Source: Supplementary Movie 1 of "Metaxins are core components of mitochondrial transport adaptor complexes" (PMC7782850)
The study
The authors use the PVD sensory neuron of living C. elegans, which has a single axon and branched anterior and posterior dendrites, to study how mitochondria are distributed and moved in neurons. They compare wild-type animals with mutants.

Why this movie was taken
It is the wild-type reference for mitochondrial behaviour in PVD; a companion movie shows a mutant. Mitochondria are labelled green by TOMM-20::GFP, a mitochondrial outer membrane marker expressed in PVD; the neuron's outline is not shown. According to the methods, movies with this timing were taken around the PVD cell body, in L3 or early L4 worms anaesthetised with levamisole, on a spinning disk confocal. Single panel, anterior to the left. One frame every 6 s for 30 min (300 frames), played at 7 frames per second; the printed clock is minutes:seconds, from 00:00 to 29:54. Scale bar (white, top right) 10 µm.

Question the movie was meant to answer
What do the labelled mitochondria in a wild-type PVD neuron do over 30 min, if anything, in shape, connection and position?

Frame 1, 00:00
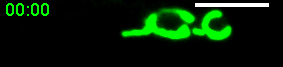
PVD is a sensory neuron that sends one axon toward the ventral nerve cord and branched dendrites along the body, and all of these draw their mitochondria from the cell body. In neurons generally, kinesin and dynein carry mitochondria along microtubules, anchoring holds many in place, and fusion and fission set their length and connections. TOMM-20::GFP marks the outer membrane, so this movie tests whether the wild-type mitochondria around the soma travel, reshape, join or divide within 30 min.

At the start, the mitochondria form long, thick tubules rather than scattered fragments, suggesting that fusion and fission favour an elongated network. The larger set curves around an unlabelled space about 4 µm across, probably the nucleus, with a thinner stretch along the side I will call dorsal and a gap at its posterior end. The dorsoventral axis is not marked, so "dorsal" and "ventral" are only names here. A straight tubule runs about 3 µm anteriorly from the set, perhaps into the base of the anterior dendrite. Just posterior, a separate C-shaped mitochondrion with a short anterior stub encloses a smaller space. A faint haze fills that space and the gap between the two, which hints at one shared cytoplasm, though out-of-focus mitochondria or a neighbouring labelled cell remain possible. The signal is saturated, so touching tubules could pass for fused ones. One frame cannot show movement.

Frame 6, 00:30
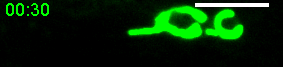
The mitochondria mostly hold their shape and spacing while the worm's body slides under the objective. The perinuclear set and the C-shaped mitochondrion move posteriorly together by about 1.7 µm, fast at first and almost stopping by 00:30, so this is not motor-driven transport.

Against that shared shift, the straight anterior tubule behaves differently. In the last 6 s its tip advances about 0.5 µm anteriorly while the rest barely moves, so the tubule probably lengthens. Kinesin or dynein pulling on the tip could do this, though tilt or a focus change could mimic it.

Around 00:18, the short stub briefly slides away from the C and nearly reaches the perinuclear set, then returns. It may therefore be a separate mitochondrion touching the C rather than part of it, but saturation hides the junction.

The thin stretch beside the probable nucleus looks thicker; because the background also brightens, focus or display scaling may explain this rather than mitochondrial growth. No clear fusion or fission occurs.

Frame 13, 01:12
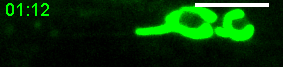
The mitochondria around the PVD soma keep their layout, with no convincing transport, fusion or fission. The drift that had nearly stopped resumes: the perinuclear set and the C-shaped mitochondrion move about 1.4 µm posteriorly, and faint granules outside the neuron (perhaps gut autofluorescence) slide the same way. The worm's body is therefore moving, not motors pulling on each organelle.

The straight anterior tubule shifts only about 1 µm, so it looks slightly longer, but its tip wobbles by a few tenths of a micrometre relative to the C. My earlier reading of lengthening now looks less secure; elastic flexing or tilt is as likely.

The perinuclear set's dorsal stretch thins and its posterior gap widens around 00:42, then the stretch thickens and the gap nearly closes by 01:12. Tubules and background brighten together as this happens, so focus or display scaling probably explains it better than fusion.

The stub stays with the C throughout, which fits continuity or a firm tether.

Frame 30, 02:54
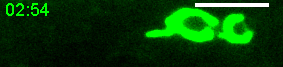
The straight anterior mitochondrion draws back toward the soma, the first change that body drift cannot easily explain. Its free part shortens from about 4 to 2.6 µm while the perinuclear set and the C-shaped mitochondrion end almost where they began along the body axis. It shrinks fairly steadily to 02:18, partly re-extends by 02:36, then shortens again, averaging under 1 µm per minute. That is far slower than typical motor runs, so weak or opposed kinesin and dynein pulling, or loss of tip anchoring, could underlie it. However, the faint granules fade and the C shifts sideways by about 0.5 µm, so tilt could hide part of the tubule. In either case, the earlier suggestion of lengthening has not held.

The C's stub briefly touches the perinuclear set around 01:48, then separates and ends shorter, with a wider gap. Contact alone therefore has not produced lasting fusion. The perinuclear tubules thicken and then thin without breaking, probably because of focus or display scaling.

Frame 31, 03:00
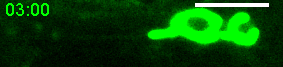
The mitochondria near the PVD soma now appear linked, but a focus change is a likelier cause than fusion. Within one 6 s step, the stub of the C-shaped mitochondrion meets the perinuclear set in a bridge about 1 µm thick, and the set's posterior gap closes into a ring. The C and the set both move posteriorly by about 0.7 µm and do not clearly converge, so the stub must have extended or come into focus to fill the space. All the tubules thicken together, the spaces they enclose shrink, and faint granules reappear outside the neuron, which suggests that the worm shifted in depth. Real fusion would mix the outer membranes and should outlast this shift; earlier contacts did not last.

The anterior tubule's tip lags the shared movement, so its free part measures about 3 µm again, up from 2.6 µm. This partial recovery weakens the case for steady motor-driven retraction in my last note and favours tilt or elastic flexing.

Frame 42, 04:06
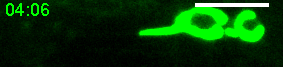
The straight anterior mitochondrion is probably being pulled out of the soma, the clearest sign yet of active behaviour. Until 03:36 its free part stays just under 3 µm and moves with the drifting soma. Then, while the perinuclear set, the C-shaped mitochondrion and the faint granules hardly move, its tip advances about 2.8 µm anteriorly in 18 s (roughly 0.15 µm/s). The tubule thins and tapers as it reaches about 5.5 µm, as expected if existing membrane is stretched by a pull at the tip. By 04:06 it has slipped back to just under 5 µm, consistent with tension or opposed motors.

The tubule probably lies in the base of the anterior dendrite, because a faint straight line of label, visible until the extension, continues from its tip toward the head along the same axis. In PVD that dendrite has minus-end-out microtubules and holds very few mitochondria when dynein is mutated (PMC7904166), so dynein is the likelier motor. A deeper segment coming into focus remains possible, but my earlier preference for tilt or flexing is now weaker.

The bridge between stub and perinuclear set narrows to a thin seam between 03:12 and 03:24, broadens into contact again until about 03:54, then thins once more. Such on-and-off contact does not support lasting fusion.

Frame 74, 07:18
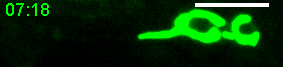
The PVD mitochondria now hold and reshape themselves rather than travel. The straight anterior mitochondrion keeps most of its gained length for over three minutes, its free part varying only between about 4.1 and 5.1 µm. It does not recoil to 3 µm, so the tip is probably anchored or kept under tension; a lasting change of focal plane remains possible.

A second change begins on the C-shaped mitochondrion. Its rounded posterior end becomes blunt and angular by 06:12, then forms a corner pointing away from the enclosed space that persists to 07:18. A pull on that end, or the start of a branch, could do this, but so could tilt.

The perinuclear set's posterior gap opens, is clearest around 06:12, and shrinks again to a thin seam when the tubules look thicker near 06:48. The two ends therefore probably lie against each other rather than being fused, and part of the opening and closing is optical. The stub remains attached to the C, without lasting fusion to the set.

The faint granules slide about 2 µm anteriorly, roughly three times as far as the perinuclear set, so they are a poorer drift reference than I assumed.

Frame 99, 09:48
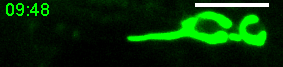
The straight anterior mitochondrion is drawn farther out of the PVD perinuclear set, and body drift cannot explain this. Its free part first shortens from about 4.8 to 3.8 µm by 08:06, so the tip was less firmly anchored than I suggested. Between 08:36 and 09:00 it lengthens to nearly 6 µm, pauses, then reaches about 7 µm by 09:48, its longest so far. In both advances the tip moves a little over 1 µm anteriorly, while soma and outside granules slide posteriorly or stay nearly still. The tubule also thins, as expected of membrane stretched by intermittent motor pulling, probably dynein if this is the dendrite, though changing tilt may contribute.

As it extends, the set's anterior end becomes pointed, and a notch appears where it meets the dorsal arm. Tension or uncovered overlap could cause this; it is not clear fission.

The C's posterior corner softens around 09:00 without growing, which weakens the branching idea. The perinuclear gap nearly closes at 07:42 and reopens, again favouring apposition over fusion.

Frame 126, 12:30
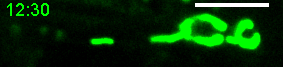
The straight anterior mitochondrion appears to divide, releasing a daughter that moves away from the PVD soma. Its free part first shortens slightly, then reaches about 9 µm by 11:12 and stays near that length. At 11:48 it is still one thin tubule of even width; by 11:54 it has split into a roughly 3 µm piece and a 6 µm stem, whose summed length nearly matches the parent, as fission predicts. The cut falls within 6 s and no local narrowing precedes it, although saturation could hide one. The stem then recoils, fast at first, to about 4 µm by 12:30, as expected of released tension. The piece keeps its length and moves about 1 µm anteriorly in the first 6 s, then slows, and the gap widens from about 1 to 5 µm.

This makes my alternative of tilt or focus much less likely. Motor pulling probably stretched the tubule. In cultured cells, tension alone can draw out a thin mitochondrial tubule that is then cut with DRP1's help (PMC10998583); DRP-1 is a good candidate here, but neither motors nor DRP-1 are labelled.

Meanwhile, the C's stub nearly detaches around 10:24–10:30, pivots by 10:42 and rejoins broadly, suggesting a flexible link or a separate touching mitochondrion. The C's arms curl closer together.

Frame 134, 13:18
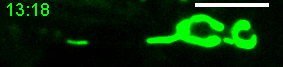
The daughter mitochondrion is now being transported away from the PVD soma in uneven bouts. It creeps at first, steps about 0.5 µm anteriorly by 12:54, pauses, then covers roughly 2 µm between 13:00 and 13:12 (about 0.18 µm/s) before slowing again. The soma and outside granules hardly move during that run. The mitochondrion stays near 3 µm long, and its gap from the stem reaches about 8 µm, so the two pieces behave independently, as expected after fission. The slowing I described at 12:30 was therefore a pause between runs.

Motion along the parent's axis fits motors on microtubules in a neurite, probably dynein if this is the anterior dendrite. Brief, fairly slow runs suggest intermittent or opposed pulling. The daughter also thins and dims, but its steady length argues for leaving focus rather than stretching.

The stem does not follow: its tip shifts about 0.6 µm anteriorly around 13:00, then stalls. The C's stub narrows at its junction by 13:18, without clear separation.

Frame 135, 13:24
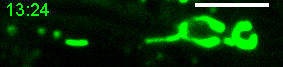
The PVD mitochondria have probably not divided again. Within 6 s, the worm seems to have shifted or tilted in depth, so the focal plane now cuts the soma differently. The daughter brightens and thickens and several outside granules appear, while the stem and the anterior half of the perinuclear set thin together. Such opposite changes fit a tilted slice better than simultaneous remodelling of separate organelles. The daughter's return at about 3 µm long supports my reading that it had dimmed by leaving focus. It stays within about 0.2 µm of its last position, so its transport has paused.

The new plane shows the stem continuing into a short upright segment at the set's anterior end, with only faint links to the dorsal and ventral arms. The dorsal weak point lies near the notch seen at 09:48, so the set may be several touching mitochondria or tubules joined out of plane. Fission there would require the gaps to persist when focus returns. The C's stub looks broadly joined again, so its narrowing at 13:18 was not separation.

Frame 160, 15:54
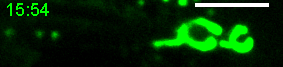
The daughter mitochondrion is carried away from the PVD soma and out of view in its longest travel yet. It covers almost 9 µm anteriorly between 13:24 and 14:12, about 0.18 µm/s on average, but in bursts: some 3 µm in the first 12 s, a pause until 13:42, and 2.6 µm in a single 6 s step at 14:06 (about 0.4 µm/s). Such alternating runs and stops are expected of motors, and the soma and outside granules barely move. The daughter stays about 3 µm long throughout, as expected of an organelle moved whole. It hovers at the edge of the field until 14:36, then moves on: the edge cuts it at 14:42, only its rear end remains at 14:48, and by 14:54 it has left.

The stem does the opposite. After briefly reaching almost 5 µm at 14:12, its free part shortens to about 3 µm by 15:30 and thickens by 15:54. This fits a tubule relaxing toward the soma after its pull weakens or its tip loses its hold.

The perinuclear set's ventral link is broad at 14:36, faint at 14:48–15:06 and broad again by 15:54, so fission there is unlikely. The dorsal link remains thin and unresolved.

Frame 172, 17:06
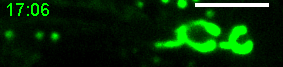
The PVD mitochondria near the soma rest: none clearly travels, divides or fuses, and most of the change comes from a depth shift. By 16:06 the stem and perinuclear set thin and dim while granules outside the neuron brighten, and over the next minute the tubules thicken again as those granules fade. Real remodelling would not reverse so evenly across separate organelles.

The shift works as an optical test. At its thinnest, the perinuclear set still shows a faint dorsal arc and a narrow ventral link around the probable nucleus, and the ventral link is broad again by 17:06. This argues against fission and favours tubules that curve out of plane, though touching ends remain possible dorsally.

The stem keeps a free part of about 3 µm after 16:18, so its relaxation toward the soma has probably ended. The exported daughter does not come back into the field, so its departure is not quickly reversed. The C and its stub stay joined and separate from the set.

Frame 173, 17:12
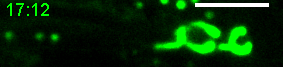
The PVD mitochondria do not visibly change in these 6 s. The perinuclear set keeps its ventral link, which thins and dims only slightly and stays far brighter than the faint bridge seen at 13:24, and its dorsal arc was already weak. The stem stays just under 3 µm long, and the C and its stub remain joined and separate from the set. The cell and the outside granules shift together by a few tenths of a micrometre, so a small movement of the worm probably accounts for what differs.

The L-shaped stem and upright segment can still be told apart from the dorsal arm. That leaves open whether they are separate mitochondria touching each other or one tubule joined out of plane, but nothing here suggests a new fission.

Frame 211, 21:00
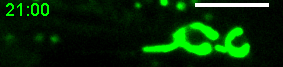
The stem left behind by the earlier division is drawn anteriorly again, so it was not simply relaxing into the PVD soma. Its free part stays near 3 µm until about 18:30, reaches about 4 µm as a thin tubule by 19:42, slips back about 1 µm by 20:00 and stays short to 20:24, then regains that length by 21:00. The soma drifts only about 0.3 µm anteriorly, against roughly 1.5 µm for the tip. Intermittent or opposed motor pulling fits, as before the division, although fading and returning outside granules show that focus also changed. No second daughter is released.

The perinuclear set's ventral link is broad again by 17:48 and stays so, which confirms that no fission occurred there. The dorsal seam fills in between about 19:18 and 20:18, when the outside granules are faint, and reopens as they return, so its appearance follows focus rather than fusion and fission.

The C's stub thins and pivots, and around 20:12 a narrow gap separates it from the still-thick C before they meet broadly again by 20:30. This favours a separate mitochondrion about 1.5 µm long resting against the C, though a thin link could remain.

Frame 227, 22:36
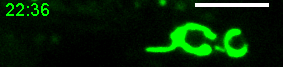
The stem is pulled out of the PVD soma and slips back repeatedly, as expected if motor pulling at its tip is intermittent or opposed and the tip lacks a lasting anchor. Its free part drops from about 4 to 3 µm by 21:18 and thickens, then regains 4 µm within 12 s. It peaks near 4.7 µm at 22:06 with a tapered, slightly bent tip and returns to about 3.3 µm by 22:36. The soma drifts only about 0.3 µm anteriorly throughout. The early thickening fits elastic recoil. The last retraction leaves the stem thin while outside granules fade, so loss of focus may exaggerate it. No daughter is released.

The perinuclear set's dorsal seam fills in gradually, and the dorsal arm looks broadly continuous with the anterior part by 22:36. This could be fusion, but saturation and the focus shift make tubules coming into plane equally plausible; persistence would be the test.

The C's stub thins and dims without clearly detaching.

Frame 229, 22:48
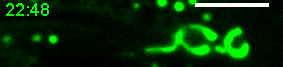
The PVD mitochondria stay in place, and a shift in depth tests the possible dorsal fusion I raised at 22:36, without supporting it. As the granules outside the neuron brighten, the dorsal arm weakens first, at its old seam by 22:42. By 22:48 the ventral link has faded too, leaving the stem and upright segment as the familiar L-shaped unit with only faint bridges to both arms. The same boundaries keep returning, which fits separate mitochondria pressed together or tubules joined out of plane. A new fission is unlikely.

The stem's tip barely moves. When the stem thickens at 22:42, its free part is still little more than 3 µm, so the retraction at 22:36 was probably real and only its thinness came from focus. It thins again by 22:48, most at the tip.

The C's stub regains thickness while touching the C, so its recent dimming was probably optical. It remains separate from the perinuclear set.

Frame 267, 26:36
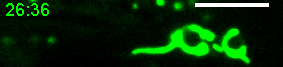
The C-shaped mitochondrion sends out a short process posteriorly and ventrally, away from its enclosed space, so the branching idea I weakened at 09:48 revives. Its end is still rounded at 23:54, and a pointed process appears within the next 6 s although outside granule brightness changes little. It shrinks to a blunt corner by 24:36, extends to about 1 µm by 25:48, bends posteriorly like a hook from 26:00 to 26:24, then straightens again by 26:36. A tip that extends, retracts and changes direction is hard to explain by focus alone. Motor pulling on the outer membrane could draw it out, as I proposed for the stem.

The stem's tip advances over 2 µm anteriorly between 23:24 and 24:00 with the soma almost still, stays long until about 25:00, slips back by 26:12, then regains over 1 µm. It slips over 1 µm in the 12 s to 25:12 while the granules are still fading, so the movement does not simply follow focus. It does not divide.

The C's stub is separated from the C by a narrow gap at 25:36–25:42, then touches it again, as expected of a separate mitochondrion.

The perinuclear set's ventral link is broad from 24:06 onward, favouring continuity there over the separate ventral arm I suggested. The dorsal arm mostly keeps a blunt end and dim seam, filling in only around 25:36 when the granules are faintest, which argues against the possible fusion at 22:36.

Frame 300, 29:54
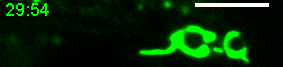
The PVD mitochondria end the movie anchored around the soma but still active at their edges. The stem slips back about 2 µm toward the soma by 27:48, stays near 3 µm to 28:48, re-extends just over 1 µm by 29:24, then slips slightly, while the soma barely moves. This again fits intermittent or opposed pulling. No second daughter is released.

The perinuclear set's posterior ends meet by 28:06 as the dorsal arm's end swings toward the ventral one, making a closed ring until about 28:48. They part by 29:12, touch again from 29:24 to 29:36, and separate once more by 29:48. Repeated closing and opening is what touching ends would do, so contact again fails to become lasting fusion. Its ventral link fades at 27:12 as outside granules brighten, then recovers, so it was not cut. The dorsal seam narrows, but focus may explain that.

The C's process is still clear at 27:18, when the outside granules are brightest, flattens to a corner by 27:42, then returns to about 1 µm. Its changes do not follow granule brightness, which supports a real protrusion that extends and retracts. The stub ends apparently separated from both neighbours, strengthening the case for a separate mitochondrion.

Over 30 min, one fission and export stand out against a largely stationary population.

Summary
PVD supplies its axon and dendrites with mitochondria from the cell body. In neurons generally, motors pull mitochondria along microtubules, anchoring holds them, and fission and fusion set their size. Here, a perinuclear set of tubules and a C-shaped mitochondrion just posterior kept their basic layout for 30 min, while body drift and depth shifts caused many apparent changes. The anterior tubule was the active site. It lengthened abruptly around 03:48, reached about 9 µm by 11:12, and between 11:48 and 11:54 split into a 3 µm daughter and a 6 µm stem, which recoiled to 4 µm. The daughter moved anteriorly in bouts, covering almost 9 µm from 13:24 to 14:12 at about 0.18 µm/s on average and up to 0.4 µm/s, and passed out of the field between 14:42 and 14:54. The stem then repeatedly extended and slipped back without dividing again. A faint line of label continues toward the head along the same path, so this is probably the anterior dendrite, where PVD microtubules are minus-end-out and mitochondria depend on dynein (PMC7904166). Intermittent or opposed pulling, probably by dynein, would explain the movement, but neither motors nor microtubules were labelled.

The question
The movie answers partly. In this neuron most somatic mitochondria stay in place, while one tubule stretches, probably divides and exports a daughter. The frames from 11:12 to 12:30 show the split: the pieces' summed length nearly matches the parent, and their gap then widens. The frames from 13:00 to 14:54 show transport, a halt and departure. In the companion *mtx-2* mutant movie, the main cluster keeps its extent along the body to within about 2 µm and releases no anterior daughter, so drift and focus shifts like those seen there do not by themselves produce such an event. Contacts at 01:48, 03:00 and 28:06 did not produce lasting fusion. Connections within the perinuclear set remain unresolved because the signal is saturated and focus changes. One neuron cannot give the frequency of division or export, and without an outline the C's compartment is uncertain.

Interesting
1. Stretching preceded division. Tension may favour DRP-1 cutting, coupling fission to export; in cultured cells, pulling on mitochondria draws out thin tubules that detach with DRP1's help, sometimes carrying outer membrane without matrix (PMC10998583). I am fairly sure of the sequence, but unsure of its cause. Imaging labelled DRP-1 and a matrix marker together, in wild type and in dynein, kinesin and *drp-1* mutants, would test this and show whether the daughter is a complete mitochondrion.

2. Mitochondria touched repeatedly without lasting fusion. The stub beside the C shows a gap at about 20:12, 25:42 and 29:54 and rejoins after the first two, so it may be a tethered neighbour, or fusion there may be restrained. The perinuclear ring closed and opened twice after 28:06. I am moderately confident that the stub is separate, but less so about the perinuclear seams. Photoactivating a matrix protein in one unit, with unsaturated z-stacks, would show whether contents mix; *fzo-1* mutants would give a no-fusion comparison.

3. The C grew a short process on the side called ventral here, which appeared within 6 s at 24:00, extended, hooked posteriorly, flattened and returned. This could be motor-drawn tubulation, like an early stage of the anterior stretching. I am fairly sure that it is real, because it does not follow the focus changes. Three-dimensional imaging with membrane and microtubule markers would test whether it follows a track into a neurite.

